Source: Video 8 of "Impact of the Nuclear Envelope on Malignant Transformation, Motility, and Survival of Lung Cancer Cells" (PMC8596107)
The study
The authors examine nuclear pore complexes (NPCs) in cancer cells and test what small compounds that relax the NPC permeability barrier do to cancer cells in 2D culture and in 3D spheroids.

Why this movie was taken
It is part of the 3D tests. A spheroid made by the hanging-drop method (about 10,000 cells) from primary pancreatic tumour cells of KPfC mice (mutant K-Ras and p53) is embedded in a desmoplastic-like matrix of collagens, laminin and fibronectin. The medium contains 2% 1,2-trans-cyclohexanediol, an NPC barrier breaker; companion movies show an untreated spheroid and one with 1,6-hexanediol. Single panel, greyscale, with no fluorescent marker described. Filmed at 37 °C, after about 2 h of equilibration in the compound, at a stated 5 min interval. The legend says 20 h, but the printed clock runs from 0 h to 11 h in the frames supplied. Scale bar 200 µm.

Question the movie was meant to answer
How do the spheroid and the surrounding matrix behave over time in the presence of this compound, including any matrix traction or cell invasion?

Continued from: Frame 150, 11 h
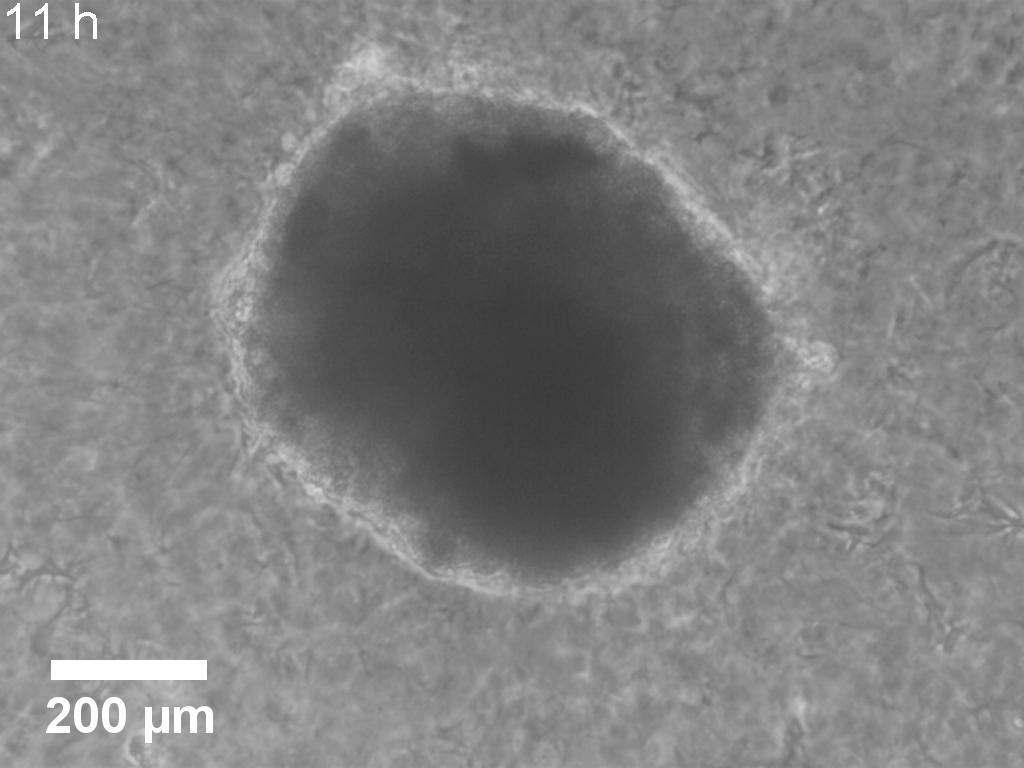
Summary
About 10,000 mutant K-Ras/p53 pancreatic tumour cells form a spheroid held together by cell-cell adhesion inside a collagen, laminin and fibronectin gel. In similar gels, tumour spheroids can contract the collagen network and realign fibre bundles, which helps cells invade [PMC7192581]. Here, in 2% 1,2-trans-cyclohexanediol, the mass stayed cohesive from 0 to 11 h: its outline barely changed, the matrix crept outward by only 1-2 µm, and no cell elongated into the gel.

Only the surface was active, and its motion declined with time. On the opposite flank, a wall between two rounded bodies broke up within about 10 min near 1.5 h. A shoulder body moved out about 15 µm by 2 h, blebbed repeatedly until about 4 h, jumped roughly 30 µm in a single frame interval near 6 h and persisted as a granular cap. A sphere on the upper margin sharpened by 5 h and collapsed near 6 h. A new round body formed at the foot of the cap after 10 h. Between 10 and 11 h, a hollow ring, probably a bubble or vesicle, wandered near the lower left margin and slipped from view. Swelling, blebbing or partial breakdown of poorly anchored cells could explain the surface changes.

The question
The movie answers the descriptive question clearly within its 11 h and this focal plane: the spheroid shows no inward matrix traction and no invasion. The 0, 2, 6, 9 and 11 h frames show this best, because the same fibre bundles stay in place and the margin sends out no strands. Weak forces, or movement above or below the plane, could be missed, and the first 2 h in the compound were not filmed.

The companion movies strengthen it. The untreated spheroid starts with radial fibres and draws the matrix inward continuously, by roughly 25 µm in the first 3 h, while the 1,6-hexanediol spheroid is also without inward pull. With one spheroid per condition, this suggests that the diol suppresses traction, but not how. Suppressed contractility, poor matrix grip and lost viability all fit, and nothing here shows leaky nuclear pores. The related 1,6-hexanediol impairs kinases and phosphatases in vitro at 1% [PMC7948595] and alters actin and microtubules in yeast [PMC10376917], so routes outside the pore are plausible.

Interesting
1. The core stays cohesive while its surface cells round up and rearrange. Cell-cell adhesion may outlast matrix grip, or dead tissue may simply be held by the gel. Confidence is moderate for the pattern and low for the cause. Stain E-cadherin, active integrin β1 and phospho-myosin alongside a viability dye, then wash out the compound and look for renewed traction.

2. Surface motion is strongest in roughly the first 7 h, with abrupt collapses near 1.5 and 6 h, and then fades to its lowest level by 9 h. This could be blebbing followed by cell death, or cells settling into an arrested state. Confidence is moderate for the decline and low for its cause. Image a membrane label, propidium iodide and a caspase reporter in three dimensions, including untreated and osmolarity-matched controls.

3. The hollow ring moves back and forth, looks about 57 µm across far from the spheroid and 49 µm near it, and gives way to a faint shadow when it crosses the tissue edge. I am fairly confident that it is not an invading cell; a bubble or vesicle moving in depth is likelier. Test with membrane and DNA dyes, focal stacks and cell-free gels containing the compound.

